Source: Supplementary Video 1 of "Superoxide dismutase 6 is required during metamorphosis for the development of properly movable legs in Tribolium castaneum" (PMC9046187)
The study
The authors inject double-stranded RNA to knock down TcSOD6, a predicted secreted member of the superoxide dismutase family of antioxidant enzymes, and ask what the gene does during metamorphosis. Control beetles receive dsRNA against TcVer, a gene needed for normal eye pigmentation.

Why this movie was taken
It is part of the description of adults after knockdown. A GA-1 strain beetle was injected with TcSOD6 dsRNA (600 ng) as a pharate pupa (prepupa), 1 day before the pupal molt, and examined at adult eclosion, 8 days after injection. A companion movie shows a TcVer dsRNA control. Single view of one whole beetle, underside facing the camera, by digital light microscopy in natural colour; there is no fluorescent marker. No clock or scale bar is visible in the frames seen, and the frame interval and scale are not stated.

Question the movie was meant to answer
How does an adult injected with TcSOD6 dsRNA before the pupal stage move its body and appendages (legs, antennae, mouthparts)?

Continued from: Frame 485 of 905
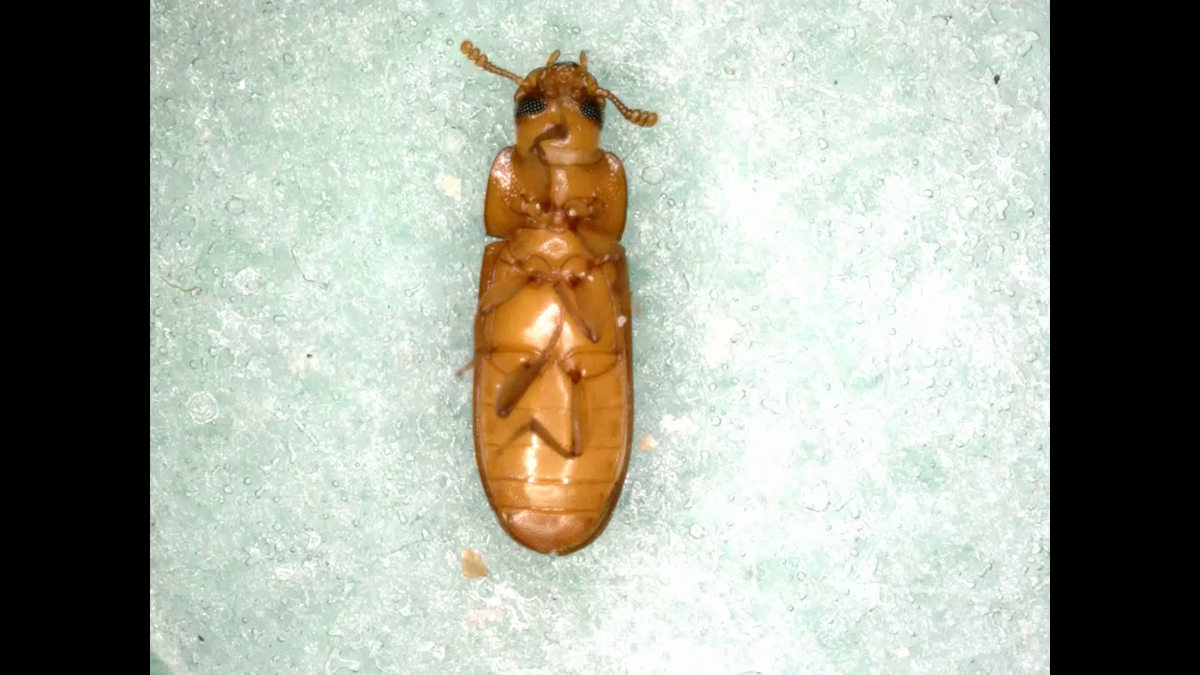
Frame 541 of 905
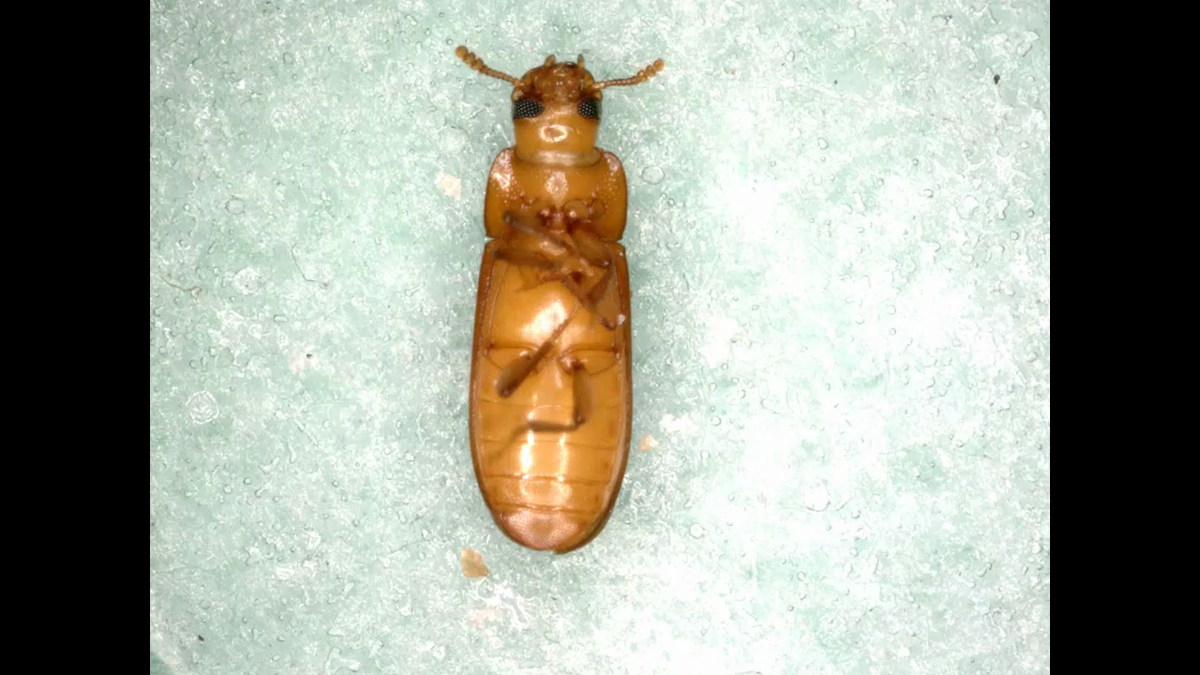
The beetle's right foreleg now strokes rhythmically without its left partner, so the earlier left-right opposition has lapsed. Its muscles draw it back behind the prothorax and bring it under the head four times, about once every 12 to 14 frames, and it ends behind the prothorax. This is the most regular rhythm so far, which suggests that the circuit for one leg can cycle on its own. The left foreleg stays back with its tibia folded inward.

The left hind femur swings forward and probably lifts as this bout begins, then holds there with the knee bent while the right foreleg cycles twice, and eases back later. The two legs are therefore not locked in a tripod phase.

The right middle leg folds in from beyond the body edge, while the left changes little until late. The right hind femur swings briefly backward, then returns with its knee tightly folded, again showing a mobile hip.

The left antenna moves outward and then forward while the right barely changes, so its basal muscles act separately. The beetle remains on its back, still without a foothold.

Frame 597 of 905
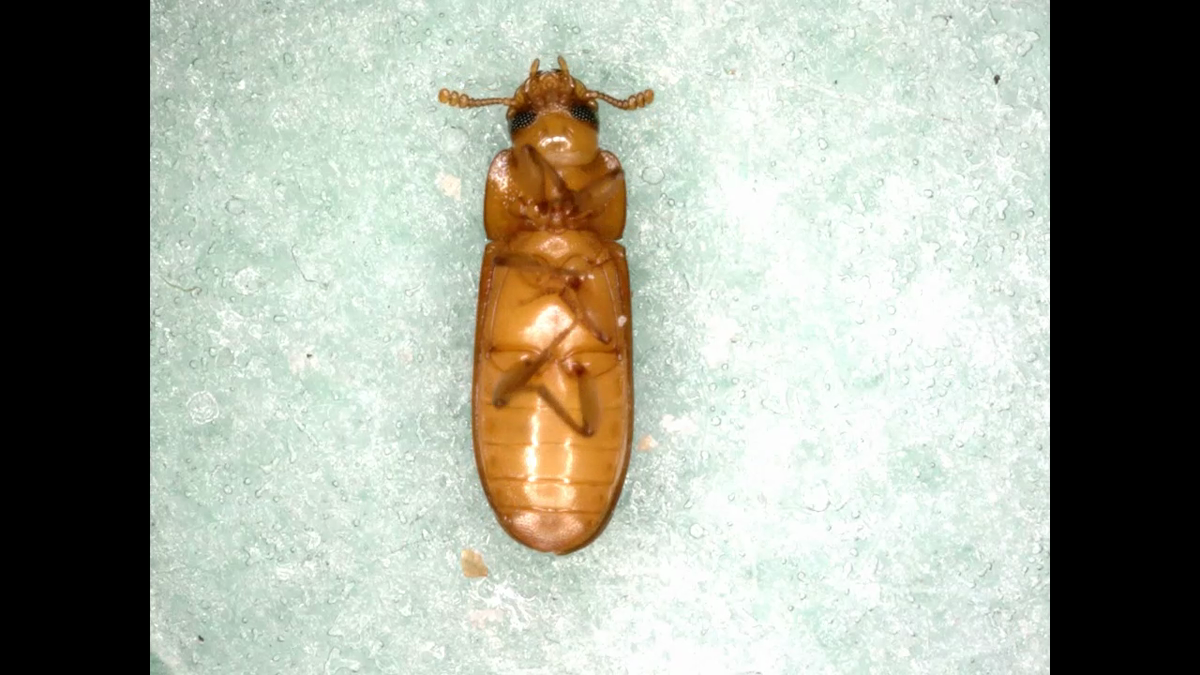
The leg circuits regain movement on both sides, so the lapse in the left foreleg was temporary. The right foreleg swings forward under the head while the left is back. The left then joins it, folding under the neck, crosses the left eye and reaches out beside it as the right retreats. The two next come forward together, the left foot passing over the head beside the eye again, before the left sweeps back alone and returns to meet the right. Opposed and paired strokes therefore mix.

The middle of this bout offers partial support for a tripod: the right middle leg swings forward with the extended left foreleg as the right foreleg moves back. As the left foreleg sweeps back past the body edge, the left middle leg appears to swing outward and the left hind knee opens, carrying its foot just across the opposite body edge, before refolding sharply at the end. Thoracic circuits can therefore link segments briefly, though unloaded legs probably do not hold the rhythm.

Neck muscles tip the head, exposing the forward-pointing palps. Both antennae end swept outward, the right now clearly moving too. The beetle still does not right itself.

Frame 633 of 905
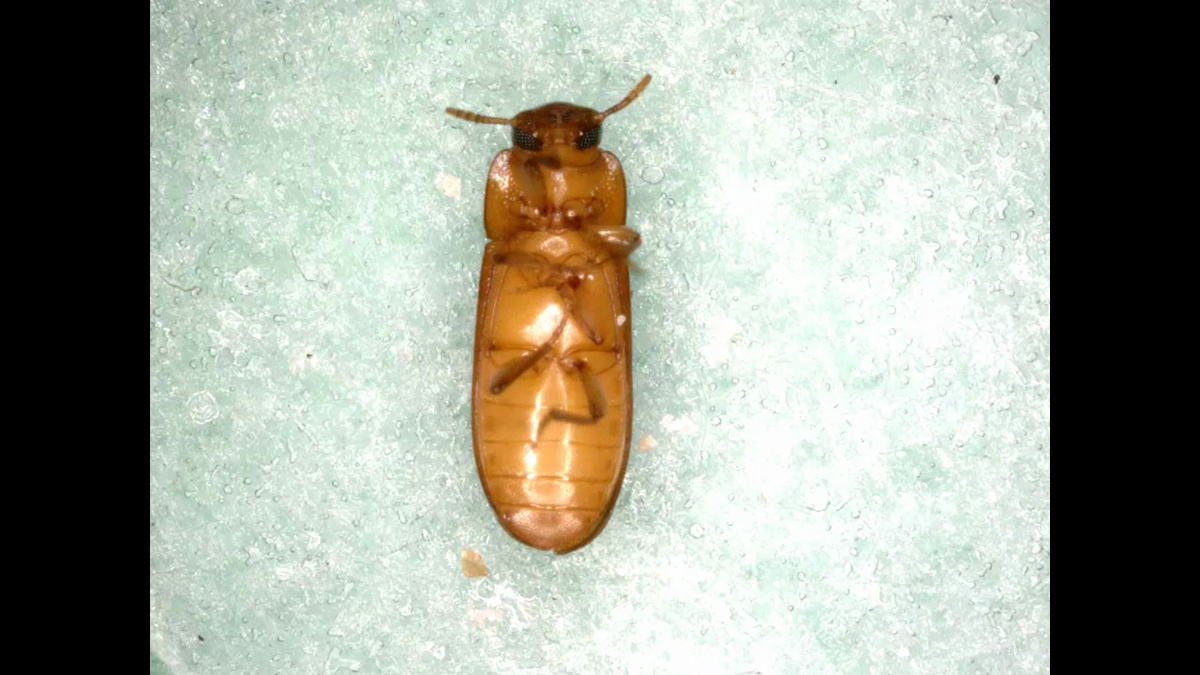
The foreleg circuits keep alternating, but the middle legs drop out, so the partial tripod seen in the last bout does not continue. From a pose with both forelegs forward, the right foreleg swings out past the prothorax edge while the left holds forward, then returns. The left foreleg next reaches under the head and sweeps rapidly outward and back, as the right stays folded under the neck. Both middle legs stay almost still. The right hind femur moves briefly backward with the right foreleg's stroke, knee still folded. The left hind knee stays tightly folded until the left foreleg sweeps back; then it opens quickly to about a right angle as its femur swings outward and forward. In a tripod gait these two left legs would move the same way, so this timing is not walking-like.

Neck muscles first turn the head slightly to the beetle's left, then bow it strongly toward the chest, hiding the palps and much of the neck. The bow could assist righting or prepare for grooming, yet the left foreleg retreats and no antennal contact shows. The left antenna then swings forward on its own basal muscles. The trunk does not turn.

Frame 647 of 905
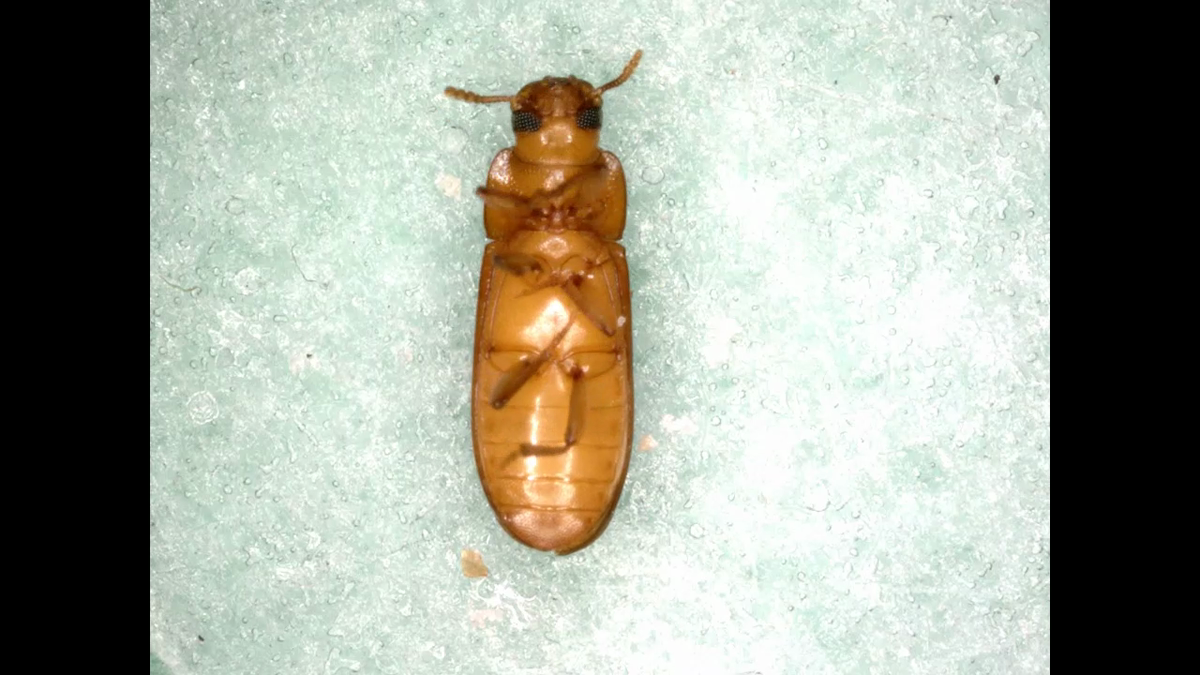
The foreleg circuits produce another opposed exchange, extending the alternation of the last two bouts. The left foreleg swings quickly from behind the prothorax toward the neck, while the right withdraws from beneath the head and moves outward. The two briefly mirror each other before the right reaches back past the prothorax edge.

The left hind femur instead swings back as its foreleg advances, the opposite of the in-step movement seen earlier and against a tripod phase. Its knee tightens slightly, then reopens toward a right angle. The right hind femur shifts back only a little with its foreleg, knee still folded, and the middle legs move little.

Neck muscles turn the head briefly, then reverse the bow and push the head out of the prothorax, carrying the antennae along. The smooth surface exposed behind the eyes is mostly the hard underside of the head capsule. Neither righting nor antennal grooming followed the bow, so it was more likely part of the search.

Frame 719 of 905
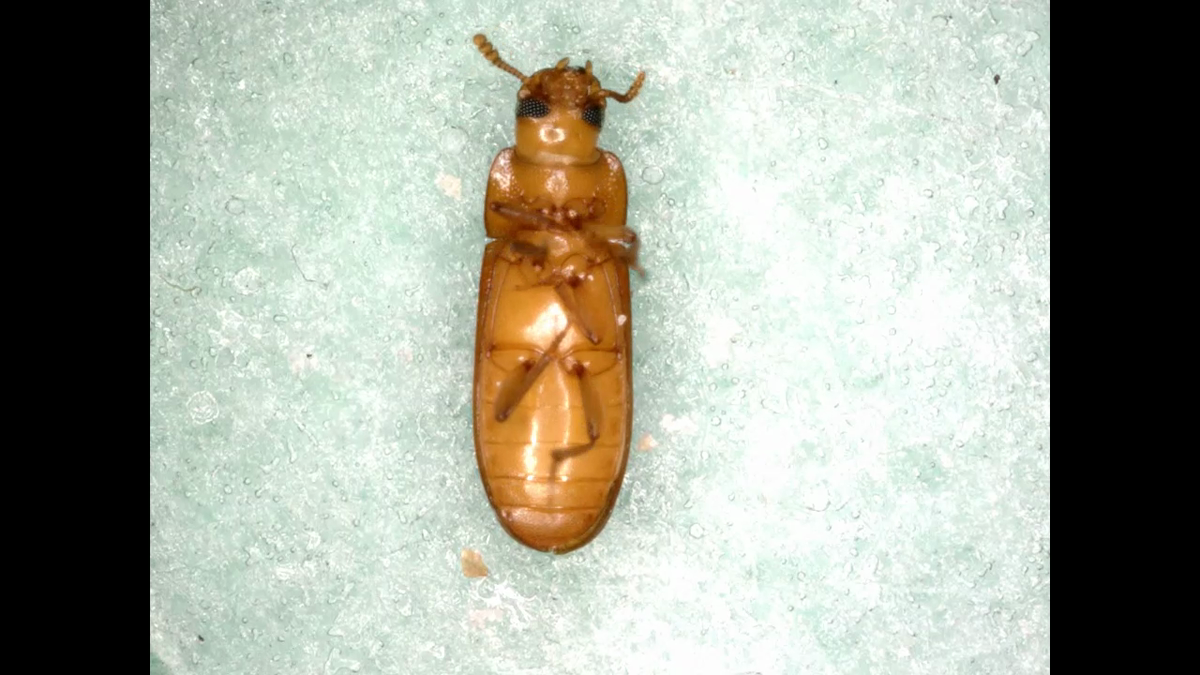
The beetle's foreleg circuits carry on their opposed strokes, then let both legs drift into the same phase. The right foreleg swings forward until its foot overlies the right eye and antennal base as the left sweeps quickly outward and back. The left foot has passed over its own eye in the same way several times, so both forelegs can reach the site of antennal grooming, but contact cannot be confirmed from one viewpoint and the foot withdraws. The left foreleg comes forward to join the right under the neck and strokes back again. Both then swing outward and end behind the prothorax together.

The left middle leg swings forward and back in step with its foreleg. In a tripod gait these neighbours would oppose each other, so coupling here is again not walking-like. The left hind knee repeatedly opens and refolds, at its widest carrying the foot just across the opposite body edge, while the right hind femur shifts back at the start and then barely moves, its knee still folded.

Basal muscles swing the right antenna forward, while the left moves outward. Neck muscles extend the head, showing the palps and a thin pale band at its rear, probably true neck membrane. The beetle does not right itself.

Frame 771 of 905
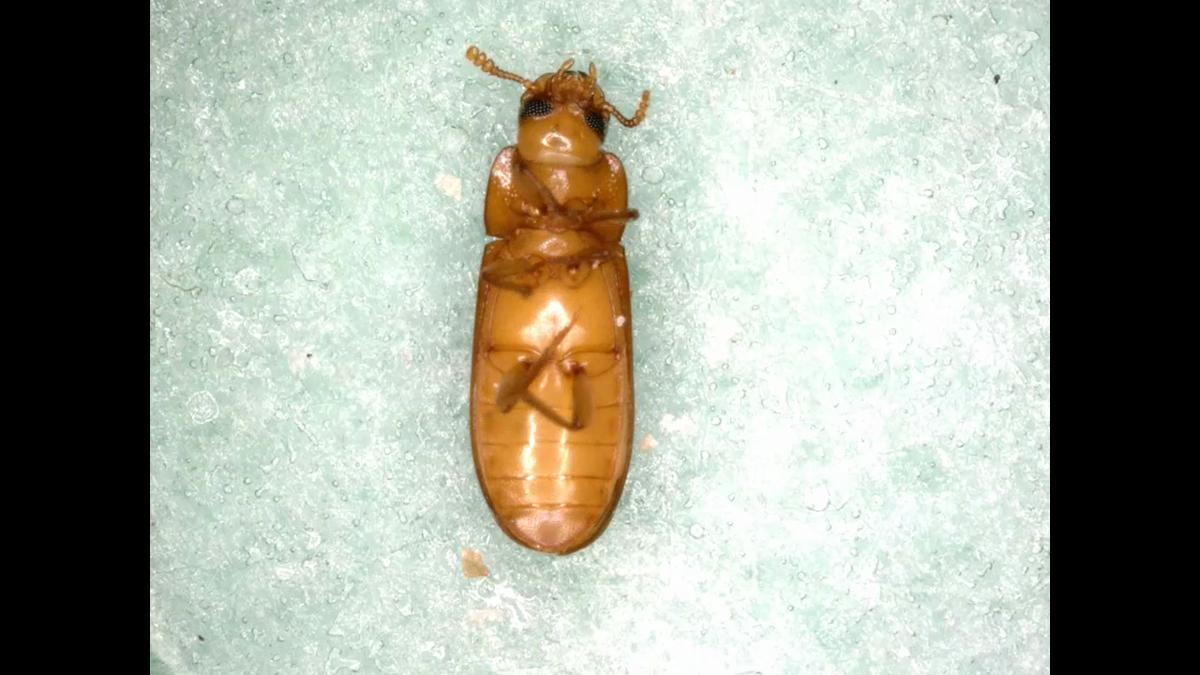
The left leg circuits now give the clearest tripod-like phase so far, linking foreleg and hind leg through a full swing and return. The left foreleg comes forward as the left hind femur swings forward with its knee tightly folded; both hold there, then move back together quickly as the hind knee opens. As they retreat, the left middle leg swings forward and outward and the right foreleg advances under the neck, so four legs fit a tripod reversal.

The right hind leg also takes a share. While the left legs hold forward, its femur swings backward as the right foreleg strokes out and back, and it comes forward again after that foreleg returns, its knee folded throughout. The pattern is still incomplete: the right foreleg strokes twice during a single left hold, the left middle leg makes an earlier excursion while its foreleg is forward, and the right middle leg barely joins in. Thoracic coupling therefore exists, though it is probably hard to sustain without ground contact.

Neck muscles turn and re-extend the head, and the left antenna shifts at its base. The beetle still does not right itself.

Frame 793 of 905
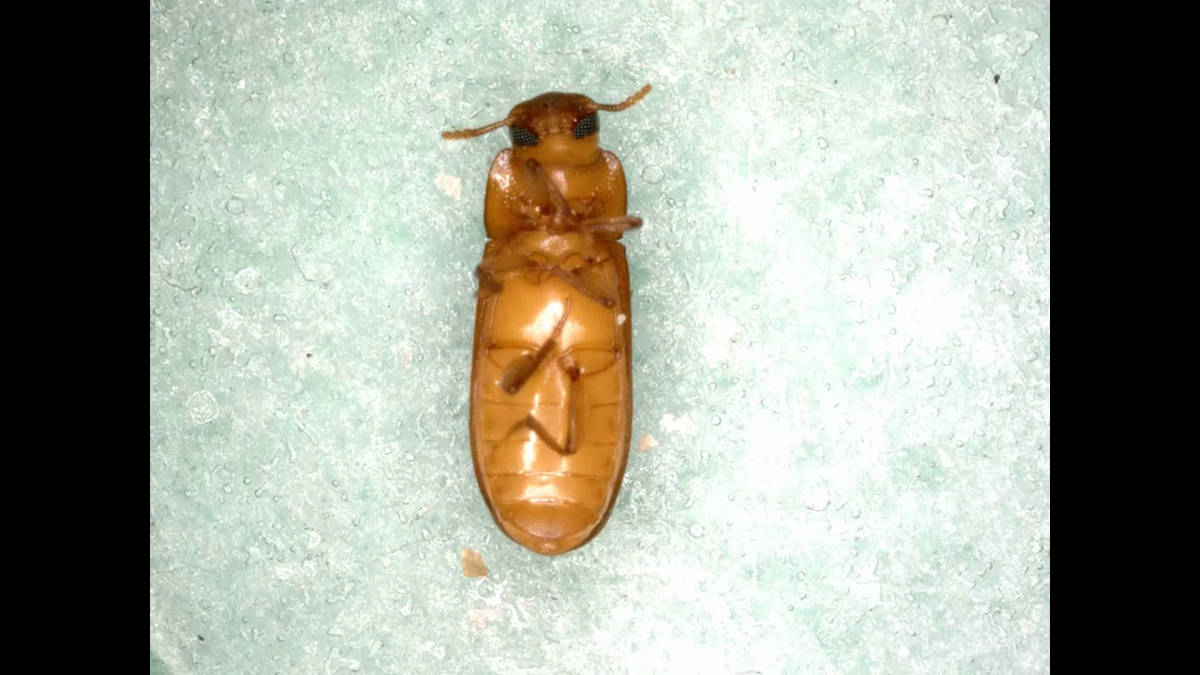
The beetle's leg circuits keep linking segments, but the tripod-like phase of the last bout breaks up. Both forelegs first swing forward together, the left reaching beside the left eye and the right folding under the neck. The left then sweeps quickly out and back, foot past the body edge; the right withdraws slightly later and starts forward again. Near-synchronous strokes do not fit walking.

The right middle leg, barely involved before, sweeps back and then rapidly forward as its tripod partner, the left foreleg, completes its advance. The right hind femur swings back during that advance and forward as the foreleg retreats, the opposition a tripod predicts. Its knee stays folded, so its hip probably still receives patterned drive. The left hind femur instead ends further back, and the left middle leg sweeps back late.

Neck muscles turn the head toward the beetle's right, largely carrying the antennae, then bow it, hiding the palps. No grooming contact or righting follows.

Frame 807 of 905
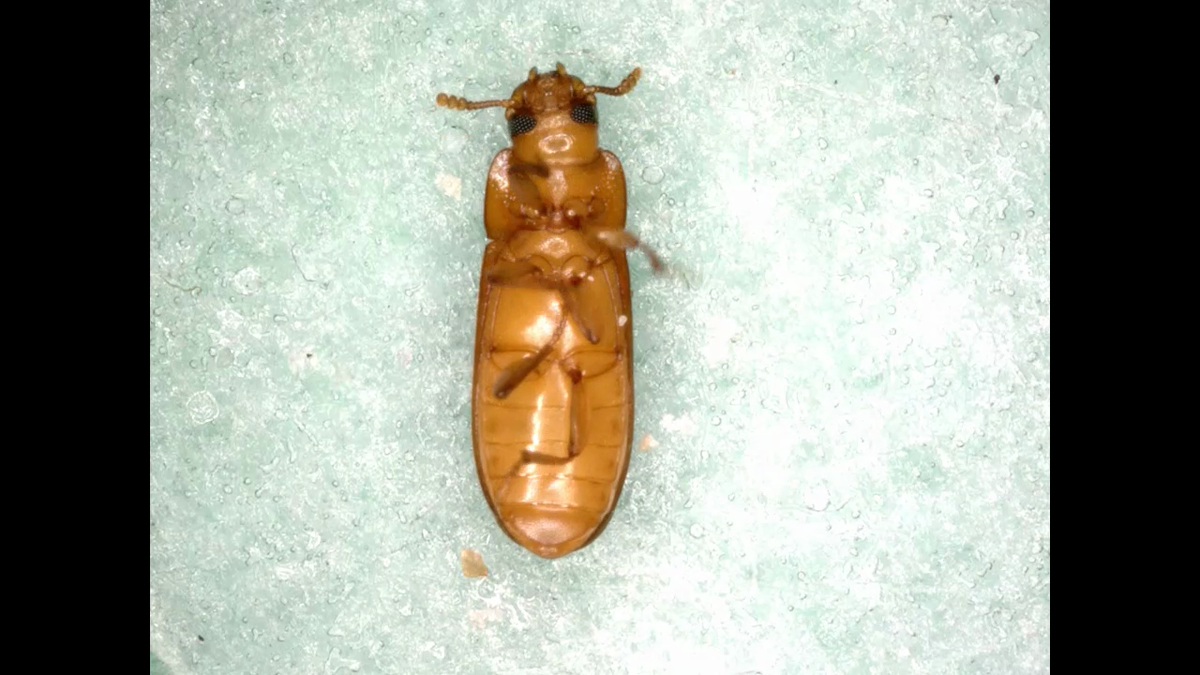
The beetle's foreleg circuits return to opposed strokes after the near-synchronous pair in the last interval. The left foreleg swings forward from behind the prothorax until its tibia lies over the side of the neck and left eye, while the right retreats slightly. The left then extends outward and sweeps rapidly behind the prothorax as the right moves forward and folds under the neck. Head contact during the forward reach is possible, but one view cannot confirm it, and no repeated wiping follows to suggest grooming.

The left middle leg moves back as its foreleg advances, as a tripod predicts, but stays back when the foreleg reverses. The left hind knee opens from tightly folded to about a right angle around that reversal, with little femur movement. The right middle leg draws in; the right hind leg hardly changes, its knee still folded. Segmental coupling thus remains transient.

Neck muscles reverse the bow, re-exposing the palps and largely carrying the antennae, again without righting.

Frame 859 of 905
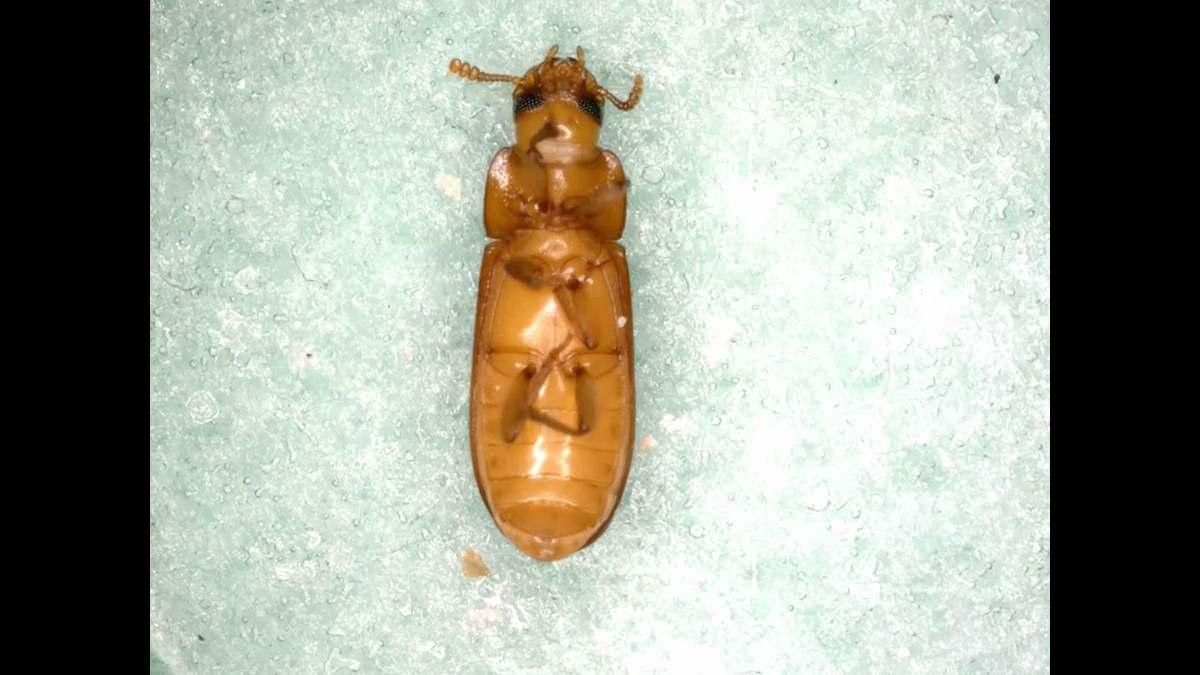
The beetle's foreleg circuits again shift from opposed strokes to a shared posture and back, so left-right coupling remains variable late in the movie. The left foreleg crosses the left eye, then sweeps back past the body edge while the right comes to hold under the head. Both then fold beneath the neck as mirror images, before the left swings out and forward once more, breaks away backward and finally starts outward again. No repeated wiping accompanies the paired pose, so grooming stays unsupported.

The right middle leg briefly puts its foot past the body edge, refolds its tibia and swings forward, back, then draws in, while the left middle leg hardly moves. The left hind femur moves outward and probably lifts, its tibia ending across the midline. Late on, the right hind femur swings clearly backward with its knee still tightly folded, again showing that the hip is driven and the restriction lies at the knee.

The abdominal tip slides gradually out behind the elytra, probably as abdominal muscles lengthen the hind segments. Neck muscles extend the head, exposing the pale band that is probably neck membrane. Righting still does not follow.

